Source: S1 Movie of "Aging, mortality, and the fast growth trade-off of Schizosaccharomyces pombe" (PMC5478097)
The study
The authors follow single Schizosaccharomyces pombe cells for many generations in a PDMS microfluidic device. Cells sit in narrow, dead-end observation channels that open into wider trenches through which medium flows.

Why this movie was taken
It is a test of medium supply in the device. Top left: fluorescein fluorescence, apparently without cells. The caption says the device held YE medium and was then supplied with YE plus fluorescein at 10 mL/h; a related supplementary figure describes the reverse switch (fluorescein first, then plain YE), so the direction in this panel is unsure. Top right: no content described. Bottom: cells loaded in narrow and wide observation channels and supplied with YE containing Calcofluor White (20 µg/mL in the related figure), which stains cell walls, especially septa; bottom left is bright field, bottom right is Calcofluor fluorescence. The strain is not stated. Frames are 15 s apart, from 0 to 885 s (printed clock). Scale bar 10 µm (bottom right).

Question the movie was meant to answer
How does the dye signal in the trenches and observation channels change over time after the medium is switched, without and with cells?

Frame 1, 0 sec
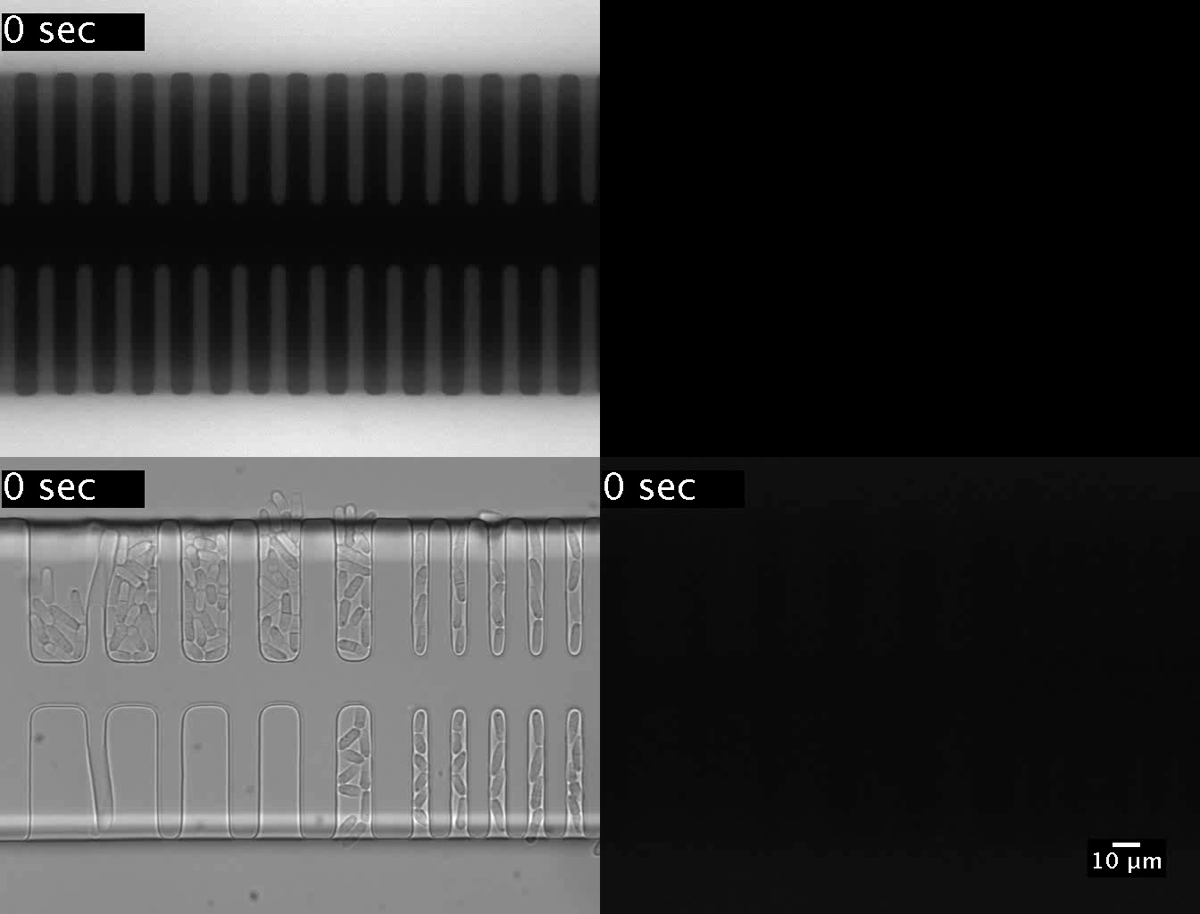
Fission yeast are rod-shaped cells that grow at their tips and divide by building a septum across the middle. Here they sit in dead-end channels, in single file in the narrow ones and as jumbled packs in the wide ones, where some spill from the mouths into the trench. Several wide channels in the lower row are empty. Flow sweeps the trenches, but a closed channel should have little through-flow, so nutrients probably reach the innermost cells mainly by diffusion through the gaps around their neighbours. The test is whether crowding slows that supply.

Calcofluor binds wall polysaccharides, most strongly at septa, so wall staining will report when dye has reached each cell. At the start, cells are visible in bright field but their walls give essentially no Calcofluor signal, so little or no dye has reached them. A few rods show transverse lines, probably septa, that could become strong binding sites.

In the cell-free device, fluorescein already fills the trenches and extends to the closed ends of the channels. The channels are dimmer, probably because they are shallower and hold less dye in the light path. Dye this far in at time zero fits a washout about to begin, although a loading that started earlier remains possible; later frames should decide.

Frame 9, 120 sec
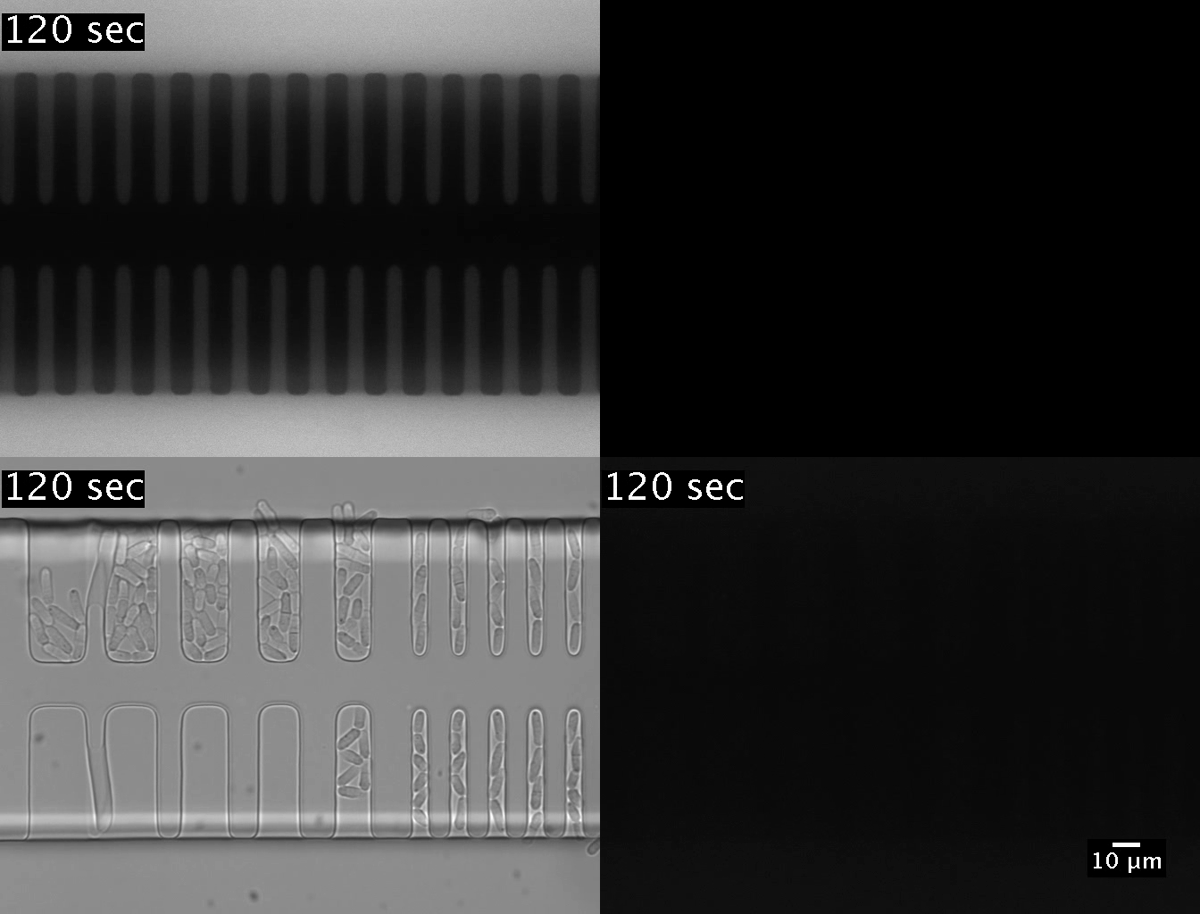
Fresh medium is beginning to replace the fluorescein: the dye fades in both trenches, modestly over the first minute and clearly by 120 s, which supports washout over loading. The cell-free channels dim along with the trenches, including at their closed ends. A small dye should diffuse along a channel tens of micrometres long in seconds, so the slow step is probably medium exchange upstream and in the trench. Bleaching is a less likely cause, since flow keeps renewing trench dye.

In the loaded device, the cells' walls and septa still show no clear Calcofluor signal, even in cells protruding into the trench. Crowding therefore cannot explain the delay; enough dye has probably not yet reached the trench.

Flow also acts on the loosely held cells: those at the mouth of the loaded wide channel in the lower row are gone, and a cluster at an upper mouth has thinned and rearranged. Deeper cells largely hold their places, as expected where flow is weak.

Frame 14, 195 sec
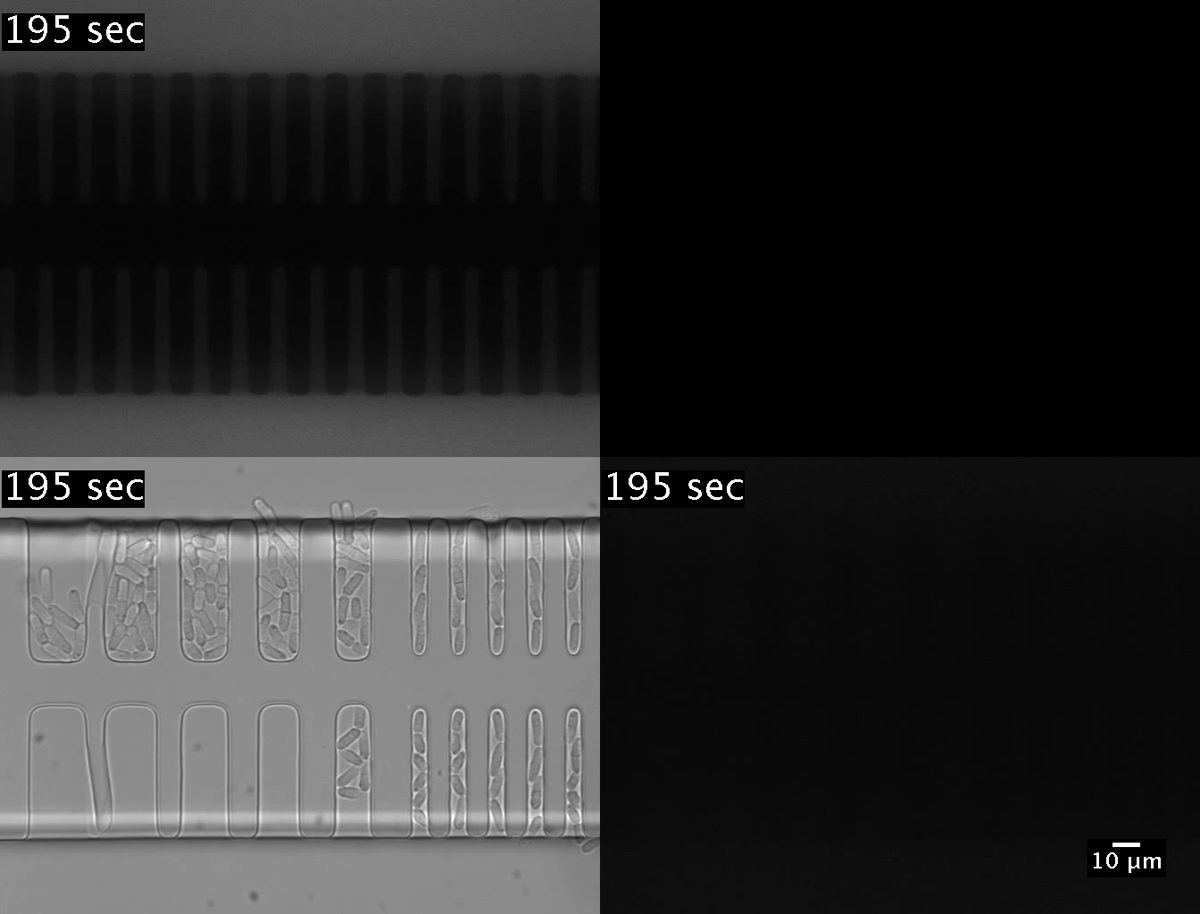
Fresh medium now displaces most of the remaining fluorescein. Trench signal falls at every step and by 195 s is clearly less than half its 120 s level on this display, so washout is now well supported. The decline is gradual rather than a sharp front, as expected if old and new medium mix in the tubing and along the slow-moving layers near the walls. The closed channels dim with the trenches and hold no bright residue at their blind ends, so without cells, diffusion appears to keep pace with the trench at this 15 s sampling.

The yeast still show no Calcofluor signal on walls or septa, even the rods projecting into the trench. Because these exposed cells are unstained too, the wait probably still lies upstream, and the effect of crowding remains untested. The projecting rods hold their places, probably wedged among neighbours. No growth or division is evident, as expected over 75 s for cells that typically take hours to divide.

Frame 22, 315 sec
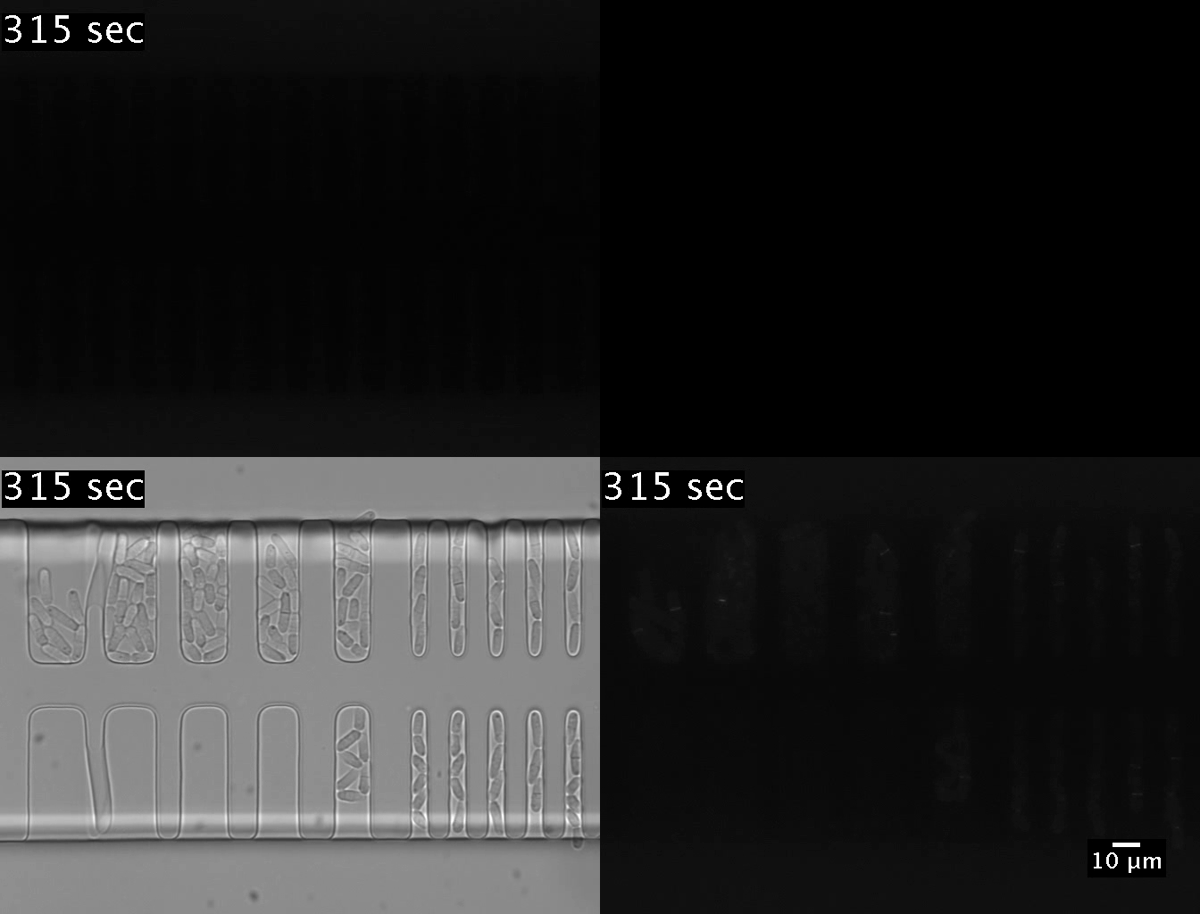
Calcofluor has now reached the yeast and is binding their walls. Staining is first faintly detectable at about 255 s on cells near the mouths of both rows. It spreads inward at 270 s, and by 285–315 s it marks wide packs and narrow files down to their closed ends. Inner cells therefore lag by perhaps 15–30 s, far less than the roughly four-minute wait before any stain appeared. Empty wide channels stay nearly dark, as expected if the signal is mostly wall-bound dye, which fluoresces much more strongly than free dye. A very faint trench glow peaks near 285 s and then eases, so this first dose is small. A few short bright lines are probably septa. The upper row looks brighter overall probably because it holds more cells, since the mouths of both rows light up together.

Without cells, fluorescein falls almost to background in trenches and channels together, completing most of the washout.

Flow also strips away cells at the mouths. The fourth upper wide channel loses its rod by 240 s, the fifth loses two in turn by 270 and 300 s, and cells leave the mouths of the third upper narrow channel by 270 s and the fourth lower narrow channel by 300 s. Wedging held them only temporarily; deeper cells stay put.

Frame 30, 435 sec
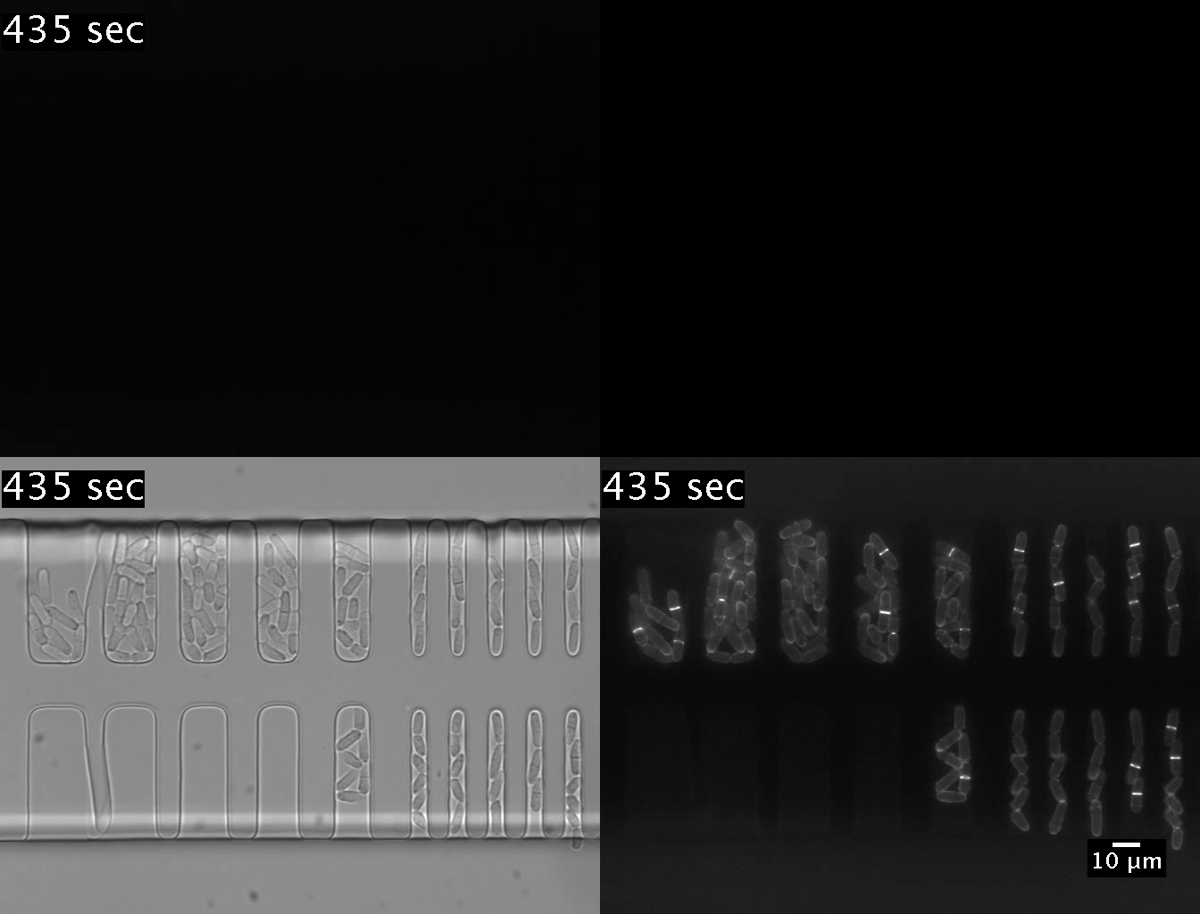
The main body of Calcofluor now reaches the yeast. Walls stay faint from 315 to 375 s, at about a tenth of their 435 s level, brighten abruptly by 390 s and strengthen through 435 s. Free dye jumps at the same step, as a glow in the trench and a fainter one in the empty channels, so the jump reflects supply. The earlier staining was probably only a trace running ahead.

The step gives a good test of crowding. In empty channels, free dye at the closed ends rises almost with the trench. In occupied channels, cells at the mouths reach half their 435 s staining at about 387 s, but the innermost cells do so only at about 400–405 s. Single-file narrow channels lag as much as the dense wide packs; sparser packs lag about 10 s. Cells in the channel therefore add roughly 10–20 s, probably because they narrow the diffusion path and because outer walls capture dye on its way in.

Bright bands across several rods confirm septa. Brighteners of this class are known to bind the linear glucan of the primary septum (PMC7661037).

Flow removes the last projecting rod of the fifth upper wide channel and the cell behind it by 330 s. Without cells, fluorescein is essentially gone.

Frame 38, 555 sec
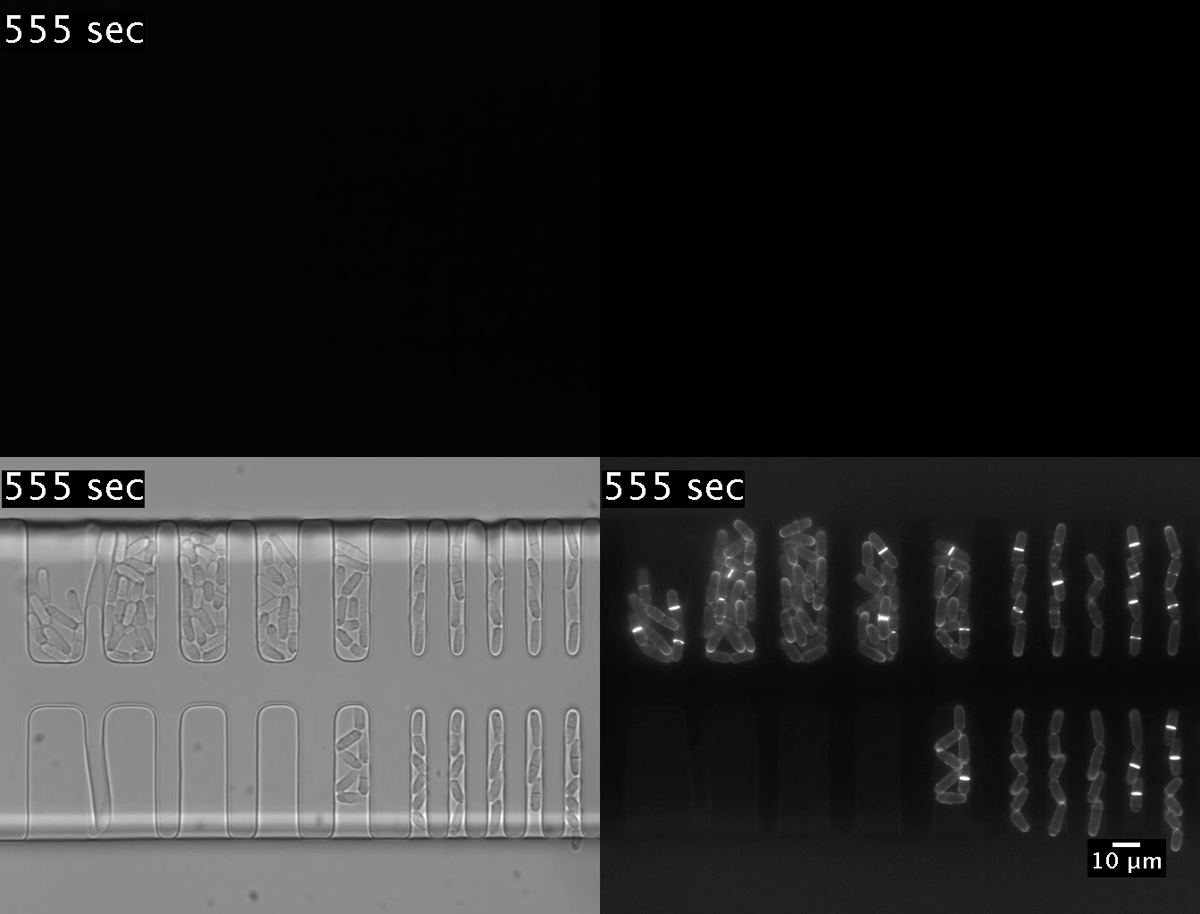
The Calcofluor supply is past its jump but still climbing: from 435 to 555 s the trench glow rises by about a fifth and side walls gain about a quarter, at mouths and closed ends alike. Packed inner cells show no new lag.

Some septa appear or strengthen faster than supply can explain. The outermost cell of the first upper wide channel gains a faint cross-line by 495 s, and the second septum of the fifth upper narrow channel emerges from an unmarked wall with bright spots at its edges. These are probably new septa growing inward as rings; older septa also brighten, probably as dye penetrates their dense glucan.

One cell deep in the fourth upper wide channel changes abruptly between 480 and 495 s. Its thin septal band becomes thick and blocky, its dark septal line in bright field gives way to a paler, notched junction, and the whole cell jumps about 2 µm toward the closed end. This is probably the start of daughter separation. In fission yeast, Agn1 erodes the wall around the septum, then turgor and Eng1 finish dissolving the primary septum (PMC8471060). The daughters still touch.

Several files lengthen by up to about 0.7 µm, probably from cell growth. No further cells are swept away, and fluorescein remains essentially absent.

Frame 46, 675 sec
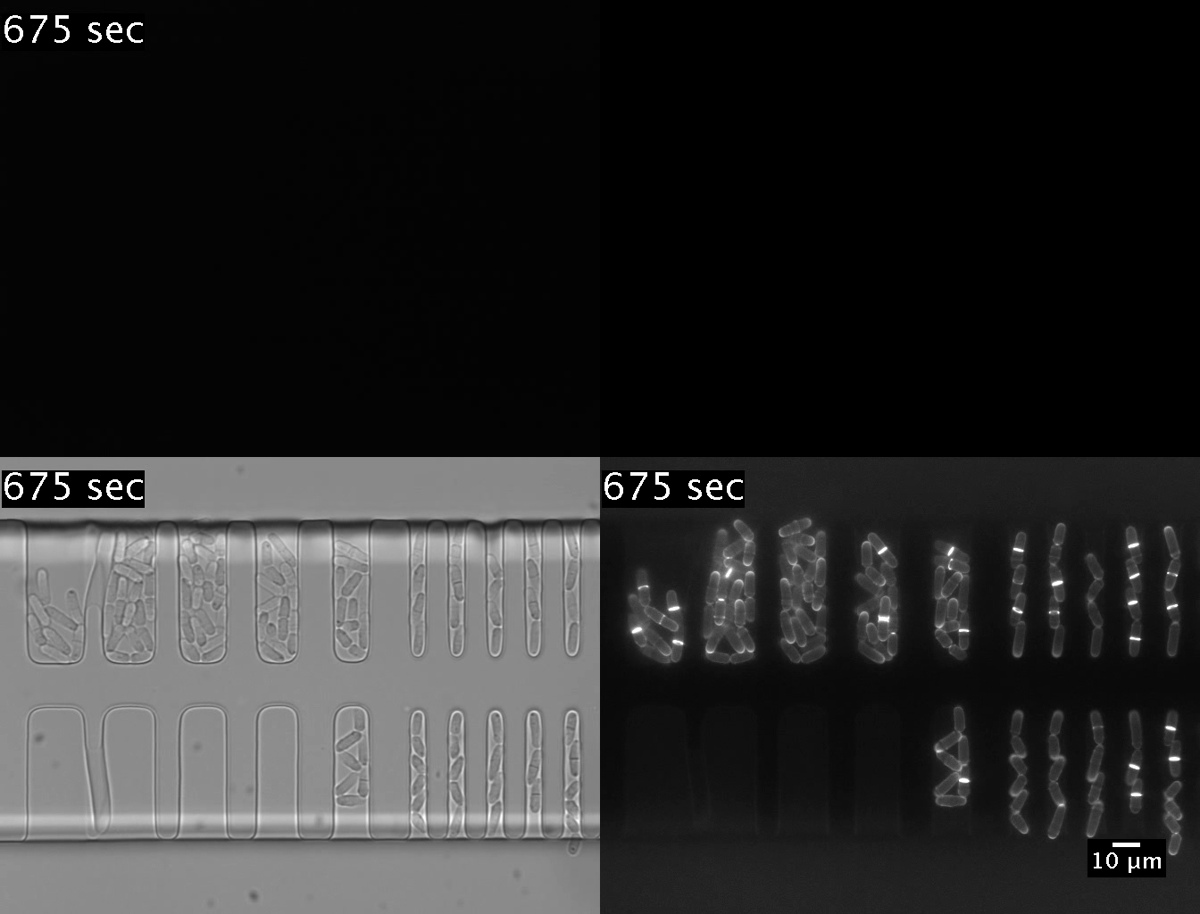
The yeast go on septating while Calcofluor supply approaches its plateau. From 555 to 675 s the trench glow rises by a further seventh and side walls by about a fifth, evenly from mouths to closed ends, so crowding still shows no lasting block.

New septa stand out from this slow background. The fourth cell of the second upper narrow channel strengthens a faint cross-line into a bright ring seen partly open, a cell near the mouth of the fifth upper wide channel shows a C-shaped band, and the innermost cell of the third lower narrow channel gains a cross-line at about 615 s. They brighten at different times under one supply, which favours glucan being laid down over slow dye uptake. A related brightener, Blankophor, delays ring constriction in fission yeast while septum glucan keeps building at the rim (PMC7661037), so the dye may be affecting these septa.

Many cells carry brighter caps at one or both ends, consistent with linear glucan also being present at the poles (PMC11326927), though a curved end viewed edge-on can look brighter too.

Files of mostly non-septated cells keep lengthening, while the fourth upper narrow channel, where all four cells are septated, does not; fission yeast are known to pause elongation around division. The thick septum stays thick, with its daughters still abutting. No further cells are swept away.

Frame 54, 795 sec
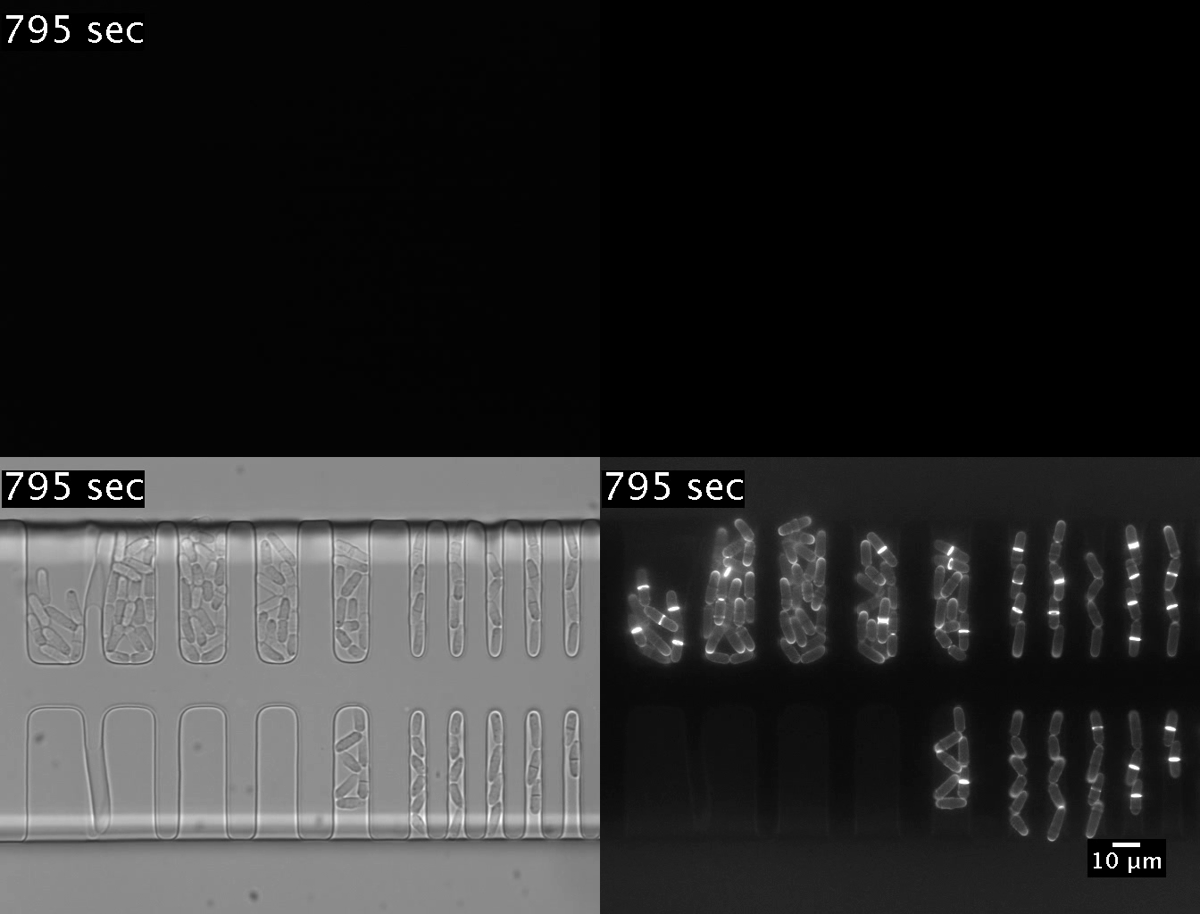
Two more yeast cells now begin to separate as wall staining slows toward a plateau. In the second upper narrow channel, the septum of the third cell loses its straight dark line between 690 and 705 s, bows into a curve and stains more thickly. In the fourth upper narrow channel, the septum nearest the mouth changes from a thin band to a thick one between 750 and 765 s, and in bright field its dark line is replaced by a pale junction between curved ends. That file, static until then, lengthens by about half a micrometre by 795 s. Curved new ends and added length fit turgor pushing out each daughter's wall as the septum is digested, and make tilting unlikely; the daughters remain in contact.

Septum formation continues. In the third lower narrow channel, the innermost cell's cross-line keeps brightening, and another cell nearer the mouth gains one from about 705–720 s.

Side walls gain only about 7%, and free dye is nearly steady.

Flow clears the four outer cells of the last lower narrow channel between 735 and 750 s. The group had been creeping outward with increasing speed, by more than a micrometre in the last minute, so flow was probably dragging on the projecting rod and loosening those behind it; the deeper septated cells stay. Fluorescein remains absent.

